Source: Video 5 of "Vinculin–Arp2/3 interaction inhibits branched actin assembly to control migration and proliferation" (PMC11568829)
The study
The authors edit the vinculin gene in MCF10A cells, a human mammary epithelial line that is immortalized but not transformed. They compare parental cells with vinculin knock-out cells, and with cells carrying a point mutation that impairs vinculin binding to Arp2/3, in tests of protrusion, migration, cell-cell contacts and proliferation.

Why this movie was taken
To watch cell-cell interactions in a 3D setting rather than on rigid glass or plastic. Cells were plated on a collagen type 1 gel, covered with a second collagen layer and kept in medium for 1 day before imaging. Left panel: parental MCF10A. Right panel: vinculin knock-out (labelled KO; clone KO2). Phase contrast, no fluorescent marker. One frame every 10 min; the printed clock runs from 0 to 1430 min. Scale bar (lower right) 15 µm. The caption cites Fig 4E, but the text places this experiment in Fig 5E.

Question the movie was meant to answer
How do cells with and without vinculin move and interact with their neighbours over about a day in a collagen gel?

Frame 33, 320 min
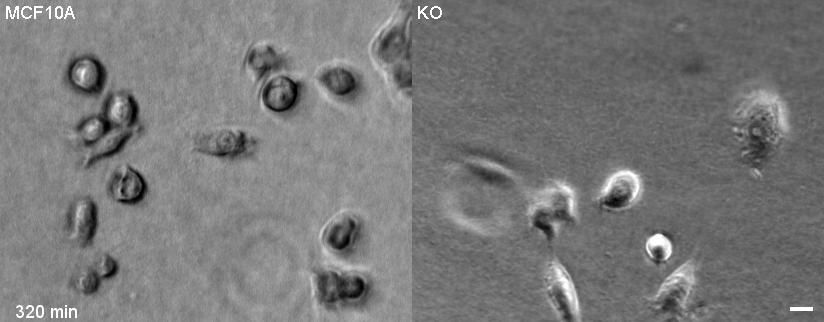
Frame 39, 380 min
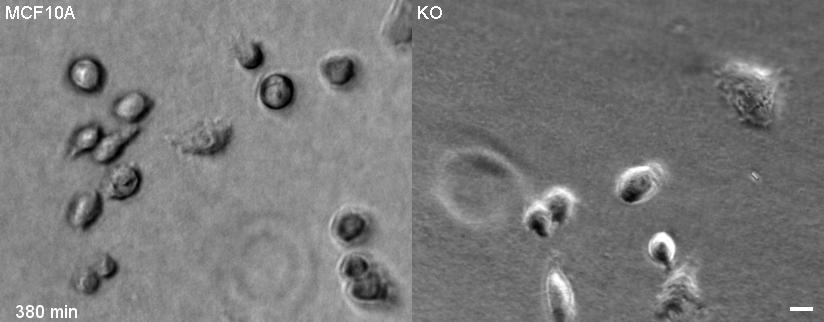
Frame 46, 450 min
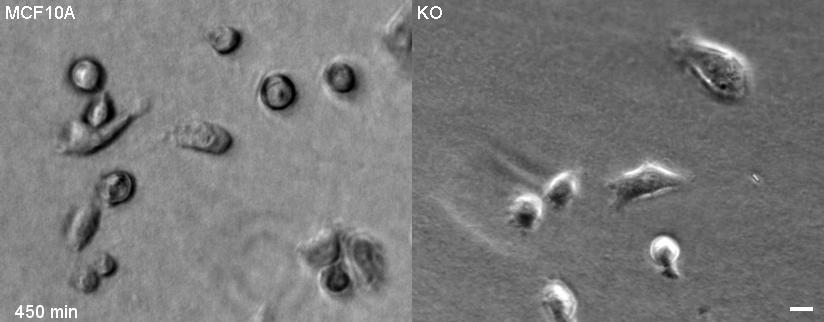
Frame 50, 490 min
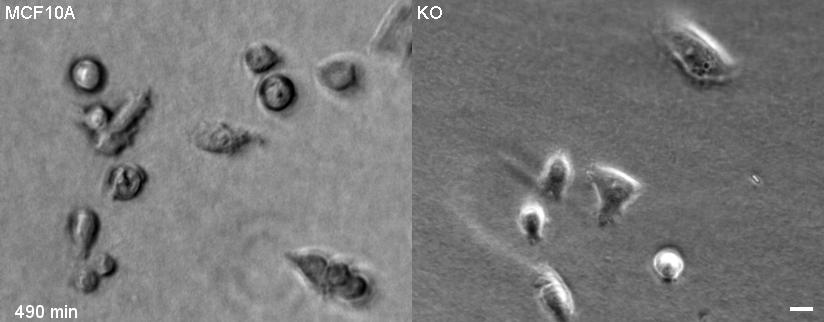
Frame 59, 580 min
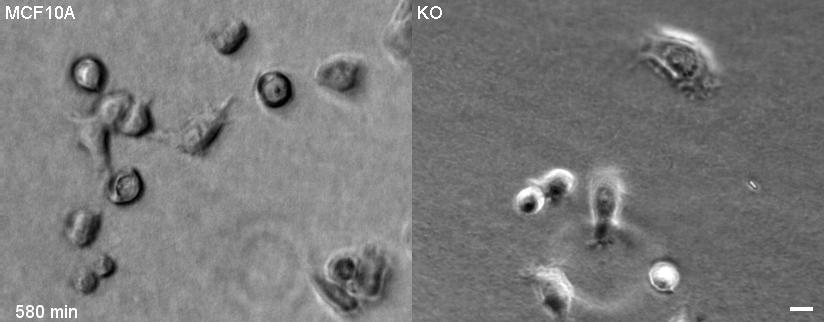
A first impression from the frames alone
A parental cell shuttles back and forth to the same round neighbour, with a return roughly every 2-3 hours. Seen: contact or close approach recurs near 300-370, 490, 610-650, 770, 890 (near only), 980-1070 and from about 1140 min. Between visits the cell withdraws about 25-35 µm along much the same line. The notes treat these as separate visits and leave chance open; placed in order they look semi-regular. Inference: this could be a polarity oscillator (protrude, touch, repolarize, retreat), a cell confined to a short collagen track, or repeated attraction to a round and possibly dying neighbour. Oscillating migration is known for cells on confined tracks, but this is a single cell, so the rhythm is provisional.

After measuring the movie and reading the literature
A cell keeps returning to one still neighbour
One normal breast epithelial cell in a collagen gel moved back and forth along a path of about 20-28 microns, returning to the same still, round neighbour about every two hours; the movement is clear, but a true rhythm and its cause are not shown.

In the parental panel a small motile cell and a round, unspreading cell below it meet again and again. I segmented the motile cell in all 144 frames, and the shuttle is real in this one cell. It goes from touching (centres 20-28 µm apart) to a gap of about 20 µm and back, with 89% of its positional variance on one line; a kymograph with the round cell held still shows the zig-zag. There are 6 clear contacts and 5 clear separations. After about 1130 min the cell spreads and stays.

A true rhythm is not established. The reader's proposed test, autocorrelation against a bounded walk, did not separate this trace from chance in windows ending by 1190 min (p 0.05-0.16), nor did its spectrum. Closest approaches are evenly spaced up to 1010 min (mean 133 min, CV 0.10; p 0.001-0.04), but CV rises to about 0.3 when the partial approach at 890 min is dropped. The cell was also picked by eye. The timing is therefore suggestive only.

The cause is untested: no collagen, death or polarity signal was recorded. The best clue is the far end. In 6 of 7 far turns the cell reverses with nobody to touch; the seventh is unclear because another cell reaches it. Contact cannot explain every reversal. The simplest reading is a polarised cell confined to a short track that ends at the round cell (about 55%). The round cell stays round and darkens, so attraction to an unhealthy cell is not excluded. Against a general behaviour, 0 of 2 other cells beside the same round cell shuttle, and none seen in the second collagen movie does, although that movie lacks a lasting round neighbour.

There is a close precedent: lone epithelial cells on fibronectin lines oscillate between the edges of their own footprint, over periods and amplitudes that include these. MCF10A cells on two-basin patterns hop by noise, another reason to doubt a clock. What remains new is only the setting.

The source passages, Fig 5 and the review history do not mention shuttling in what I read. They say parental cells rarely dissociate after meeting. This cell leaves its neighbour 5 times in the movie cited for that point. But touching is not proof of a junction, and one cell with an odd partner does not overturn a tenfold difference. It shows only that the rule for scoring a junction matters. The next step is collagen reflection imaging with a viability dye, in many fields.

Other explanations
Shares total 100% with the 55% above.
1. Irregular wandering that looks rhythmic, chosen after the fact: 20%. FOR: autocorrelation and spectrum do not beat bounded walks; CV 0.3 without the 890 approach. AGAINST: interval p 0.001-0.04; repeated retracing of one line.
2. Attraction to a round, perhaps dying, neighbour: 12%. FOR: same target each time; it stays round and its centre darkens from 104 to 55; the cell stays there after 1130. AGAINST: no death marker (darkening could be focus); a line ending there predicts the same returns.
3. Contact inhibition of locomotion as driver: 6%. FOR: 5 of 6 clear contacts end in withdrawal. AGAINST: far turns without contact in 6 of 7; contacts last 30-110 min.
4. Internal polarity oscillator without confinement: 5%. FOR: even intervals. AGAINST: no reporter; need not retrace one line.
5. Artefact: 2%. No splice jump, masks checked, slow drift.
Neutral: no pull on the round cell seen on contact or departure (0.23 vs 0.12 µm, sd about 1 µm, no positive control), so a weak junction is not excluded.

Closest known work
Nearest, opened by search terms: PMC8257581. Single MDCK and Caco2 cells and some RPE1 oscillate regularly on fibronectin lines, turning at the edge of their own footprint; period <1 h to 20 h, amplitude about 20 to 500 µm. SAME: lone epithelial cells, zig-zag, turning with no neighbour; our 20-28 µm and about 133 min fall in that range. DIFFERS: 2D lines; amplitude grows there (not in RPE1); no neighbour. LEFT AS NEW: only the setting (one MCF10A cell in collagen with a round neighbour at one end).
PMC9395190, opened by search terms: cells in 3D cell-derived matrix, some moving back and forth about a fixed position; contraction cycles about 5-8 min, cytoplast turning 36 min. Same kind of motion, much faster.
PMC12392504, opened by search terms: MCF10A hop by noise between two pattern basins, MDA-MB-231 hop in a limit cycle. Same cell line; argues against a clock.
PMC8115695, opened by search terms: collective back-and-forth of primary mammary cells in collagen cages; many cells, not one.
Listing only: PMC3773336, contact inhibition on lines. Could not open: PMC11145245, footprints and oscillatory migration.

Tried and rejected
Low-threshold segmentation merged cells, replaced by a tighter mask. Template tracking of the round cell was off by a few px; a ring filter and an outward-edge fit gave the same closest-approach times. A test for tugging found nothing but has about 1 µm noise and no positive control. Autocorrelation and spectrum did not separate the trace from bounded walks. Joint p-values needing a high count of minima were set aside as chosen after seeing the data. Two comparator cells gave no matching shuttle: lower cell intervals 100-190 min, CV 0.32; right neighbour 2 minima. Searches for 3D zyxin-linked oscillation, MCF10A pair collisions and repeated return to a neighbour did not surface a match.

